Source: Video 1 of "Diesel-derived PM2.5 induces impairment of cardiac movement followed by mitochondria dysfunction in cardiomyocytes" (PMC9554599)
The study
The authors expose cultured HL-1 cells, a mouse cardiomyocyte cell line, to diesel-derived fine particulate matter (PM2.5) for 12 h and examine mitochondria, metabolism, gene expression and calcium signals.

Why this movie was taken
It is the untreated control (label: diesel PM2.5, 0 µg/mL) of a three-condition set; the other conditions are 10 and 100 µg/mL. Live cells were loaded for 1 h at 37°C with 5 µM Fluo-4 AM, a calcium indicator that gets brighter when calcium rises, then rinsed with Tyrode's solution and filmed on a fluorescence microscope. The movie is a single panel shown in greyscale, with black side borders. Six videos were taken at random per condition. The label reads 30 fps; there is no clock, and it is unsure whether playback is real time. The file has 981 frames, of which only about 246 are distinct, so many are repeats. Scale bar 50 µm.

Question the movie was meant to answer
In untreated cells, does the calcium signal change over time, and if so, how often and over how much of the field?

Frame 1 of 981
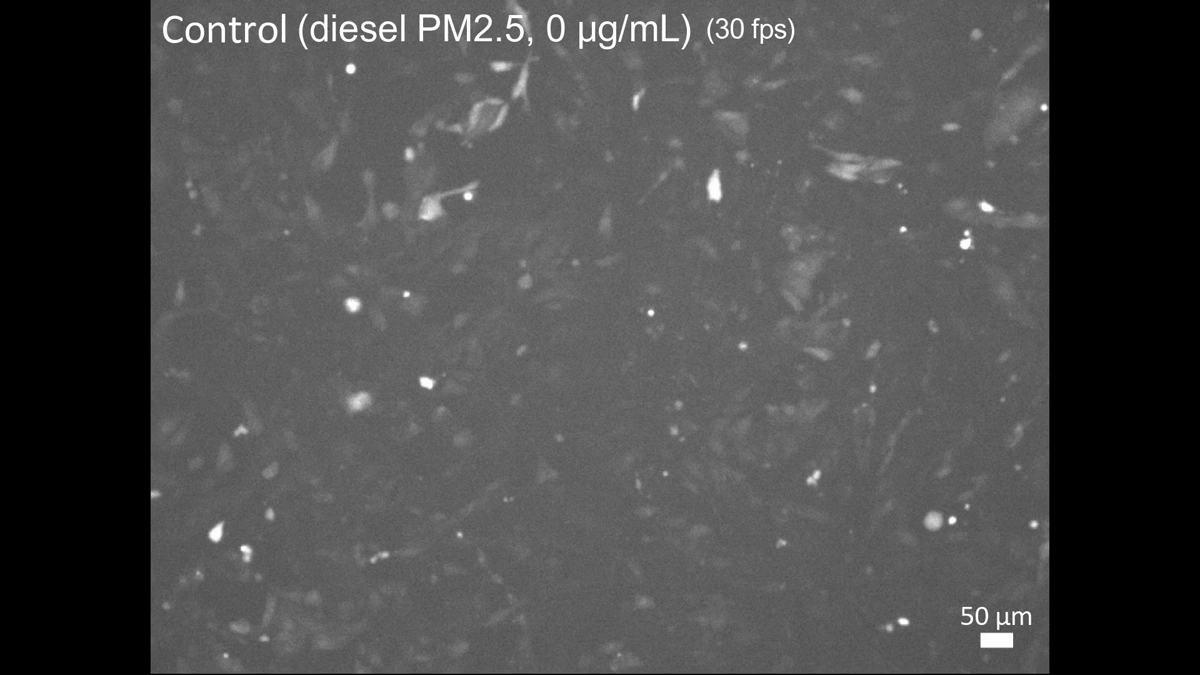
HL-1 cells are atrial-derived mouse cardiomyocytes that keep an electrical and contractile phenotype in culture and, when confluent, can beat spontaneously. In such cells, pacemaker currents (with calcium cycling from internal stores) bring the membrane to threshold, L-type channels admit calcium, and ryanodine receptors release much more from the sarcoplasmic reticulum. SERCA and the sodium-calcium exchanger then clear it so the cell relaxes. Gap junctions pass the action potential between neighbours, so a well-coupled sheet should flash nearly together, whereas poorly coupled cells should flash independently. Fluo-4 reports this cytosolic calcium, and the untreated culture sets the baseline rhythm and coupling against which PM2.5-exposed cells will be judged.

At this moment most of the layer appears to be at low calcium: spread and spindle-shaped cells barely rise above background across a field more than a millimetre wide. That fits the interval between beats, but one frame cannot distinguish it from a quiescent culture. A few elongated cells and one small cluster are moderately brighter, through higher calcium, more dye or greater thickness. The scattered compact, intensely bright bodies are probably rounded, calcium-overloaded or dying cells and debris; since Fluo-4 is not ratiometric, only changes over time can show which cells are cycling calcium.

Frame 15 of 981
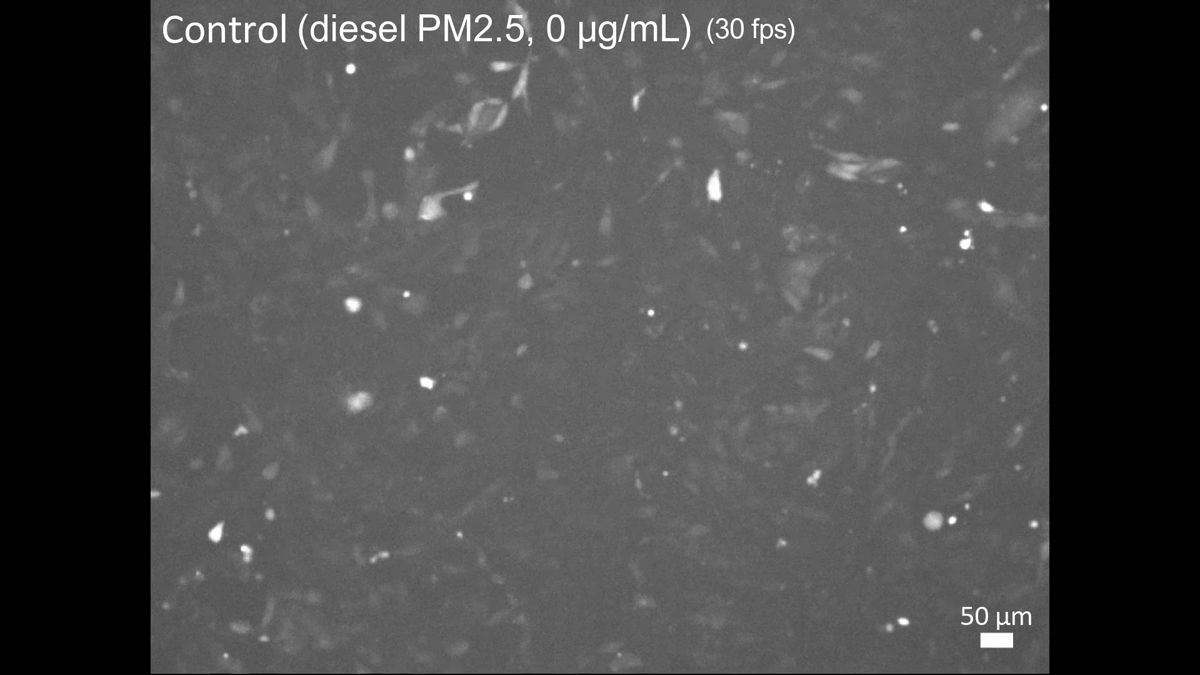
The right-sided cells are still clearing calcium, so this layer has probably just finished a transient and no cell group is clearly firing. The broad triangular cell right of centre, the elongated cluster above it, the long cell lying against a bright compact body near the right edge, and some spread cells at the lower left all dim slightly in place. The fade is small but confined to particular cells, whereas bleaching or a focus change would dim the compact bodies and the other cells as well. It is therefore most likely the tail of an earlier transient that began before filming, as SERCA and the sodium-calcium exchanger lower cytosolic calcium. The onset itself was not recorded.

The compact, very bright bodies hold steady, as expected of cells or debris that are not cycling calcium, although several are saturated at their centres and could hide small changes. At the labelled rate this covers only about half a second, short enough to fall between beats, so the lack of a new transient does not mean that the culture is quiescent.

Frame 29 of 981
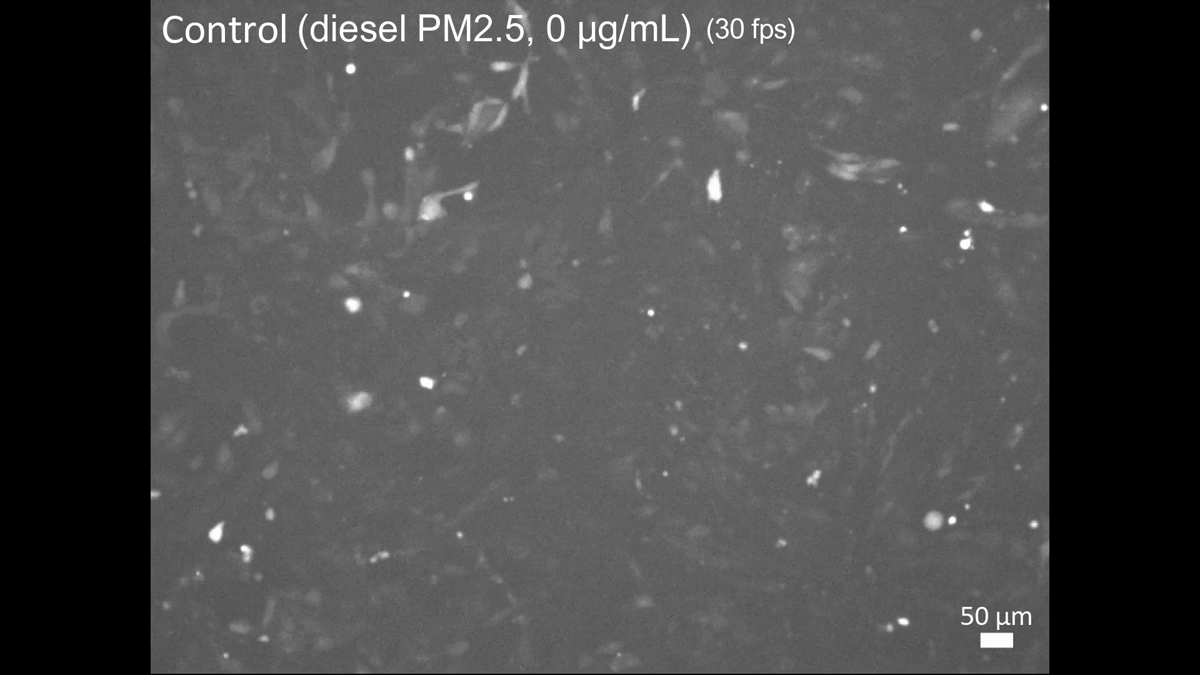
A patch of coupled cells on the upper left now appears to begin a calcium transient, the first evidence that this untreated culture is active. Spread cells there stay near baseline at first, then brighten together in place. These include the curved cell by the left edge and the flat cells just above a compact bright body, whose outlines now emerge from the background. A rapid rise shared by several neighbours fits an action potential opening L-type channels and triggering ryanodine-receptor release, with gap junctions probably recruiting adjoining cells. Slow dye leakage or focus drift would not pick out this patch so abruptly.

Most cells in the centre and right have not joined, so this is either the leading part of a spreading wave or a locally coupled group firing alone. Repeated frames limit how finely the rise can be timed. The compact bright bodies beside the responding cells stay steady, which supports their being non-cycling cells or debris.

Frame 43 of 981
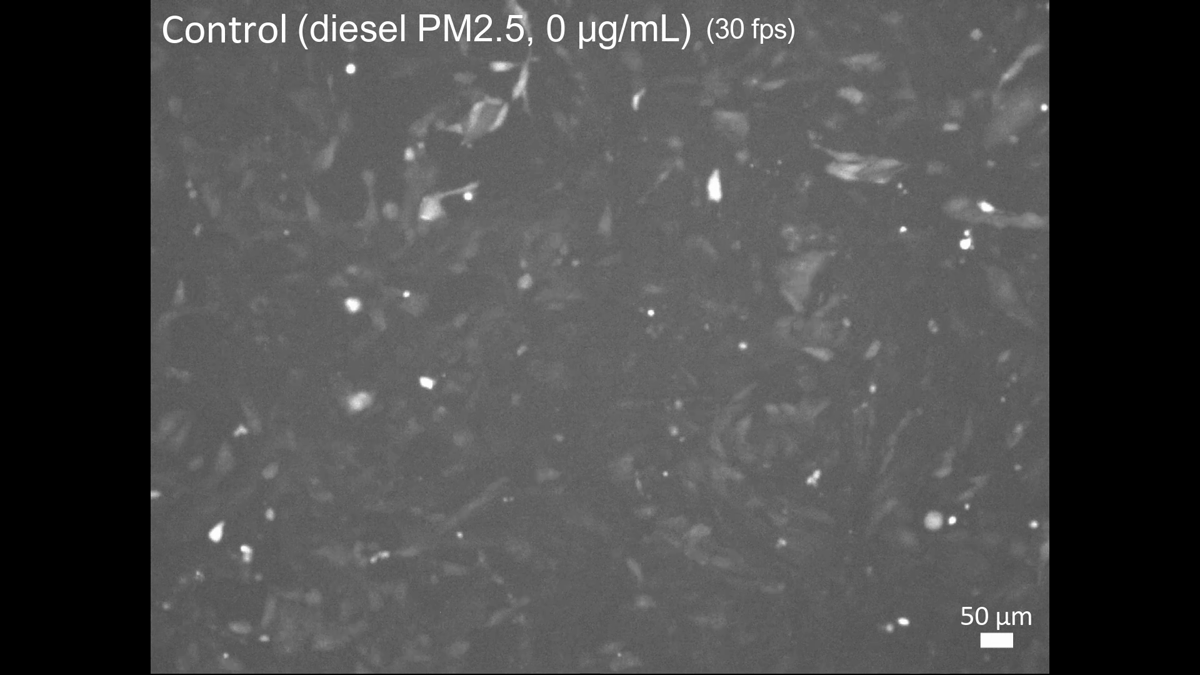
A much larger group of cells now fires a calcium transient, across the right side, the centre and the lower part of the layer. These cells stay near baseline while the small upper-left patch subsides, with its curved cell by the left edge fading back. Then the bright ring-like cells just inward of that patch and the spindle cells of the lower centre brighten, followed within about 6 frames by the broad triangular cell right of centre, the elongated cluster above it, the long cell at the right edge and many previously invisible cells below. Such a steep, shared rise suggests an action potential passing through gap junctions and triggering ryanodine-receptor release in each cell.

The ring-like cells lie next to the upper-left patch and fire roughly 0.4 s after it at the labelled rate, but the lower-centre cells, far from it, fire within a frame or two of them. That argues against one smooth wave from the patch. Separate pacemaker sites or slow conduction between weakly coupled regions seem more likely. With a new image only about every four frames, the exact route cannot be resolved. The upper-left patch does not join, so the field is active but not fully synchronous.

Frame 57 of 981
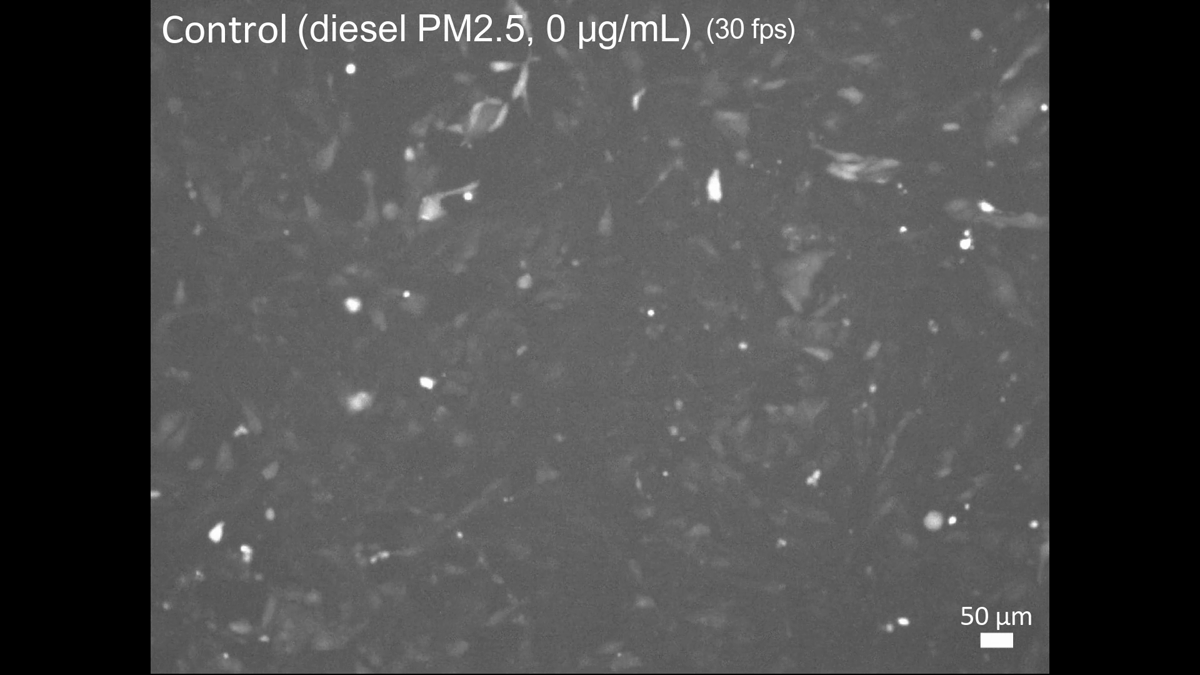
The cells that fired together are now clearing their calcium, and the transient decays across the centre, right and lower parts of the layer. The swirl of curved cells below and left of the broad triangular cell fades steadily until its outlines nearly merge with the background. Many thin cells along the lower field fade in parallel, in place. This gradual fall contrasts with the steep onset, as expected when release is brief and triggered but removal depends on slower pumping, mainly by SERCA with help from the sodium-calcium exchanger (known from cardiomyocytes generally, not tested here).

Clearance differs between cells. Roughly half a second after firing at the labelled rate, the swirl, the lower-centre cells and a cell near the top edge keep only about a quarter to a third of their rise. The triangular cell still holds over four fifths of its rise and the elongated cluster above it about three quarters. Their persistent brightness is therefore largely uncleared calcium; the cluster also started from a bright resting level, probably through dye load or thickness. Slower pumping or longer release could each explain the lag. No new patch fires, including at the upper left, so the beat interval is still unknown.

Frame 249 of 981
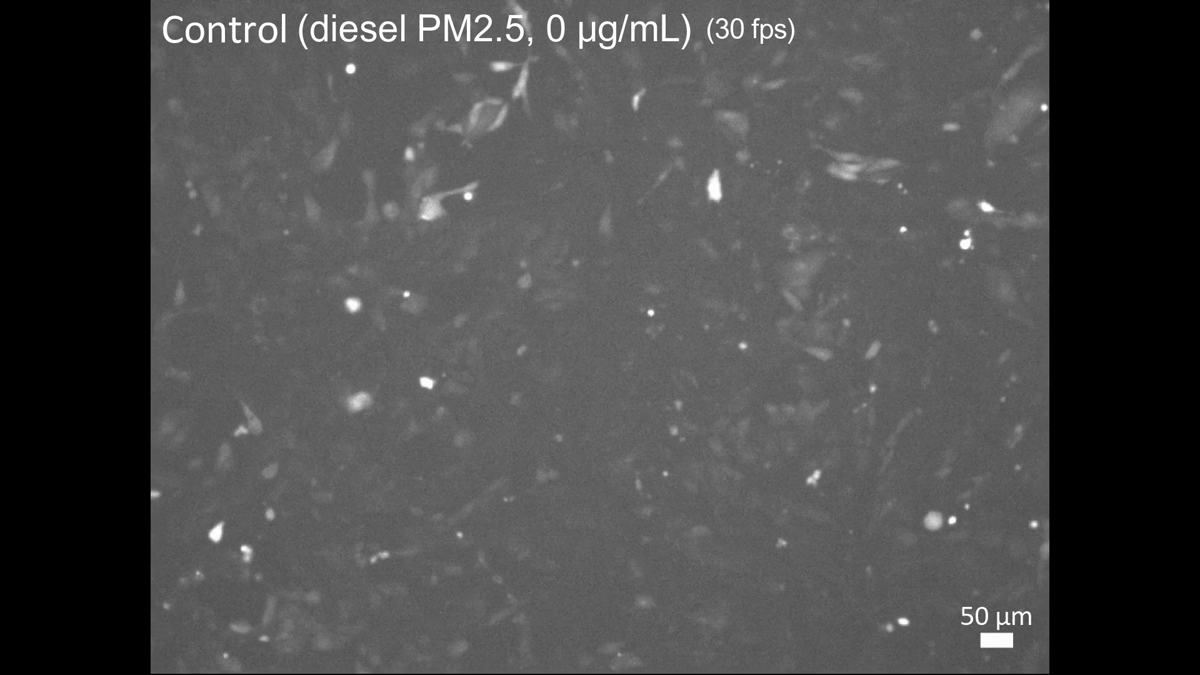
The same cells are firing repeatedly, so this untreated layer is rhythmically active. The right-sided group around the broad triangular cell, with the long cell at the right edge and spindle cells lower down, fires near frames 99, 157 and 219 and is clearing calcium again by now. The beat interval is therefore near 58 frames, about two seconds at the labelled rate. Each rise takes at most about 0.25 s and the fall most of a second, again matching triggered release and slower clearance.

The upper-left patch keeps a different rhythm. Its curved and flat cells fire near frames 81, 132, 174 and 222, roughly every 47 frames, and its latest transient merely happens to coincide with the main group's. Two regions with different intervals suggest that the patch has its own pacemaker and is only weakly coupled to the rest; this explains its early firing near the start better than delayed conduction does. In other work HL-1 cells are heterogeneous, with pacemaker current found in only some of them (PMC3938655).

A spindle cell near the left edge does something else. Its calcium signal climbs slowly from about frame 165, over two seconds or more, and is high now. No sharp onset is seen, so this does not look like a beat; slow calcium entry or release is possible, but the movie does not show the cause.

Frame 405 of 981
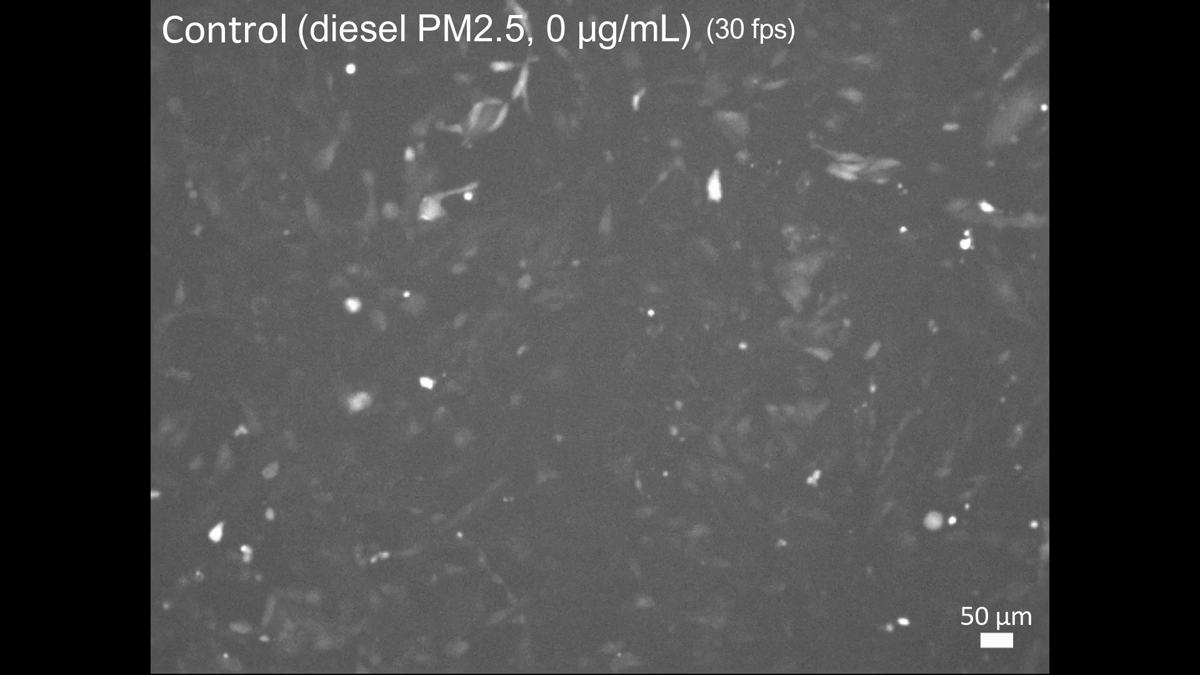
The main group of cells keeps beating, with little sign of drift in resting calcium. The broad triangular cell fires near frames 273, 329 and 389, intervals of 56 to 60 frames or about 1.9 s if the label is real time, and is already clearing calcium again. The cell is brighter now than at frame 249 mainly because it fired more recently.

Spindle cells in the lower centre are clearly bright by frame 385, while the triangular cell has only begun to rise. Excitation may therefore spread upward from a lower site through gap junctions, although faster calcium release or a stronger dye signal there could look the same. A single lower origin is not the whole story, because the ring-like cells left of centre near the top rise about as early, far from the lower site.

The upper-left patch fires near frames 270, 322 and 374. Its shorter interval makes it advance on the main group, from near coincidence to about half a second ahead, with the left-edge cells rising a few frames before the flat cells further in. That steady slide supports a separate, faster pacemaker near the left edge.

The spindle cell near the left edge loses its raised calcium between about frames 285 and 320 and then stays dim. The elevation lasted some five seconds, several times longer than a beat, so it was a single slow event rather than independent, less frequent firing.

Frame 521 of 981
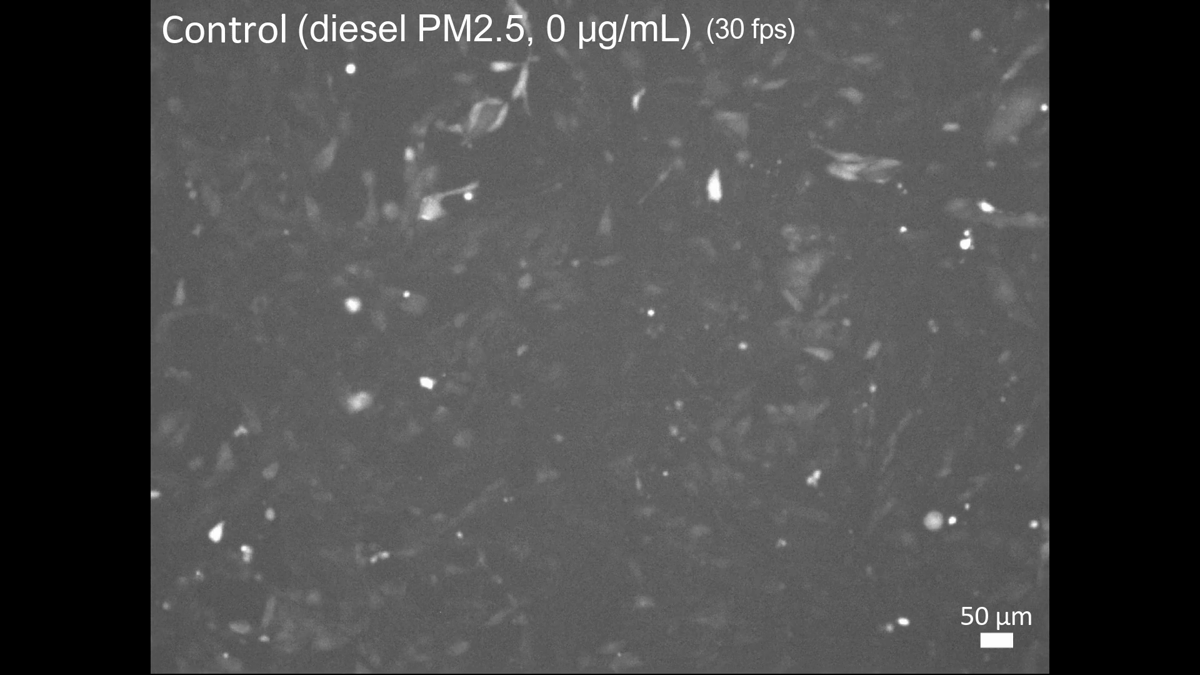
The right-sided and lower-field cells hold a stable beat, with two further cycles in roughly 116 frames. The broad triangular cell fires near frames 443 and 499 and is already clearing calcium here, as it was at frame 405. That agrees with an interval of about 56 frames, or some 32 beats per minute if the label is real time. Resting and decaying levels look much as before, so SERCA and the sodium-calcium exchanger are probably keeping pace with each release.

Lower-centre spindle cells and the triangular cell are bright by about frame 500, whereas some cells toward the top right, the centre and the lower left rise 3 to 9 frames later. This modestly supports spread outward from the lower centre, though the ring-like cells near the top are early too.

The upper-left patch changes behaviour. It fires near frame 419, left-edge cells first, then again only about 30 frames later, near 450, just after the main group. In that early transient the order reverses: the flat cells nearest the centre rise first and the left-edge cells last. The main group's excitation has probably entered the patch and triggered it ahead of its own schedule. By frame 500 the patch fires again at about its usual interval. Coupling between the regions is therefore present but intermittent: the patch can be captured when it has recovered, yet otherwise follows its own pacemaker.

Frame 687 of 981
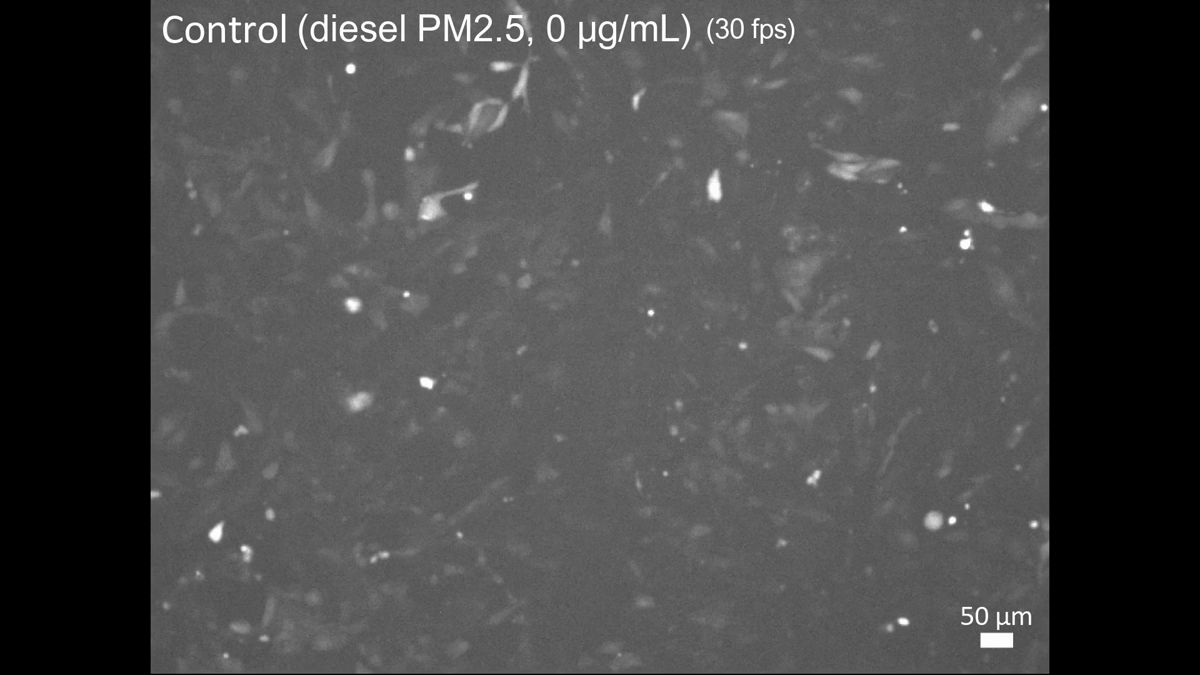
The main group keeps its pace. The lower-field cells fire by frame 666 and the broad triangular cell by 673, and all are clearing calcium again here. Set against the firing near frame 500, this fits three more cycles of about 56 frames. The triangular cell's dim and bright levels look little changed, so neither resting calcium nor release is visibly drifting.

The order of recruitment has changed on the right. Cells toward the top right are already bright at 666, while the triangular cell is still near its low; in the earlier beat they lagged behind it. The lower-centre cells still precede the triangular cell, and the ring-like cells near the top precede it by more than 10 frames. Excitation therefore probably reaches the triangular cell by variable paths or from more than one early site, or that cell is slow to respond through weak gap-junctional coupling.

The upper-left patch fires at its own interval near frames 545, 601 and 646, each time ahead of or between the main beats, and then again near 678, only about 30 frames later and just after the main group. In this early transient the flat cells nearest the centre again lead and the left-edge cells follow. That repeats the apparent capture by the main group seen near frame 450, and explains why the patch is brighter here than at frame 521.

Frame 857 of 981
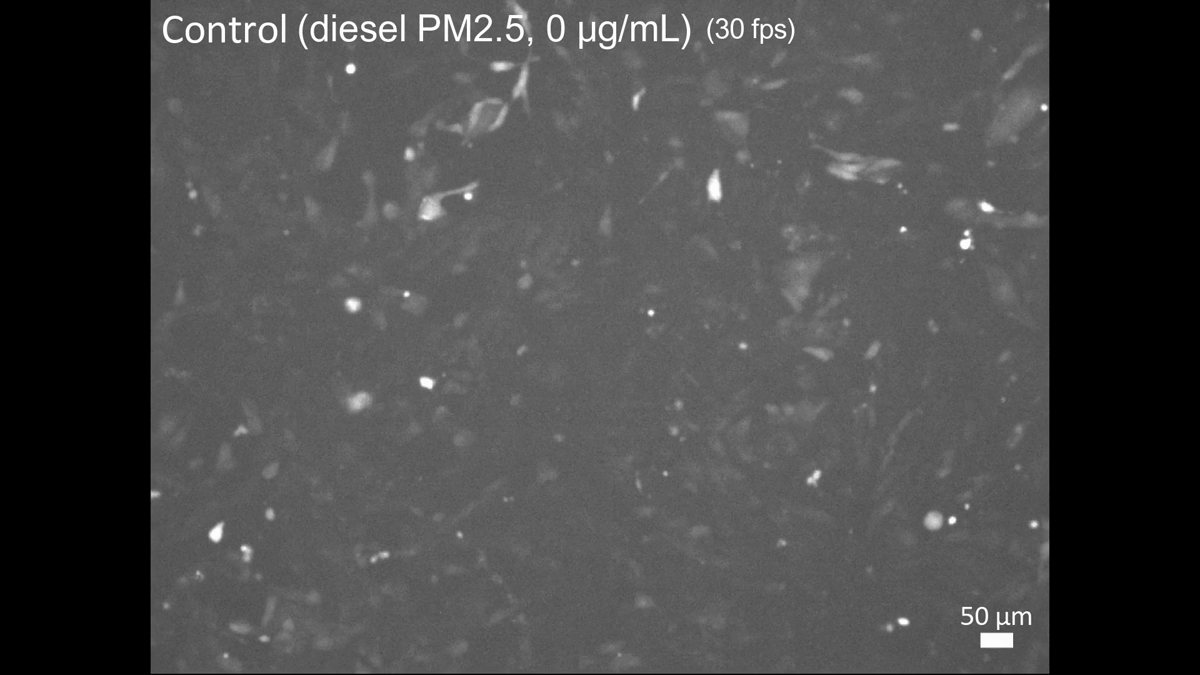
The main group is still beating at its established pace, and calcium is again being cleared after a release. The broad triangular cell falls to its low near frame 829, brightens sharply by 836 and is fading here. Compared with its firing near 673, this fits three more cycles of about 54 frames, within the sampling error of the earlier 56. Its low and high levels look similar to before, so neither store release nor SERCA and exchanger clearance shows obvious rundown.

The triangular, lower-field and right-edge cells are bright by 836, but the elongated cluster above and several top-right cells brighten further only by 843. That reverses the order at 666 to 673, so excitation probably takes no fixed route through the gap-junction network, perhaps because the initiating site shifts.

The upper-left patch, after its early transient near frame 678, fires near 727, 773 and 824. It starts close to the main beat near 725 and then runs about 10 frames ahead of the next two, with the left-edge cells again leading. The early firing thus seems to have reset its rhythm rather than stopped it. The patch is dimmer here than at frame 687 because its own last transient is further back, even though the main group is at a similar decay phase.

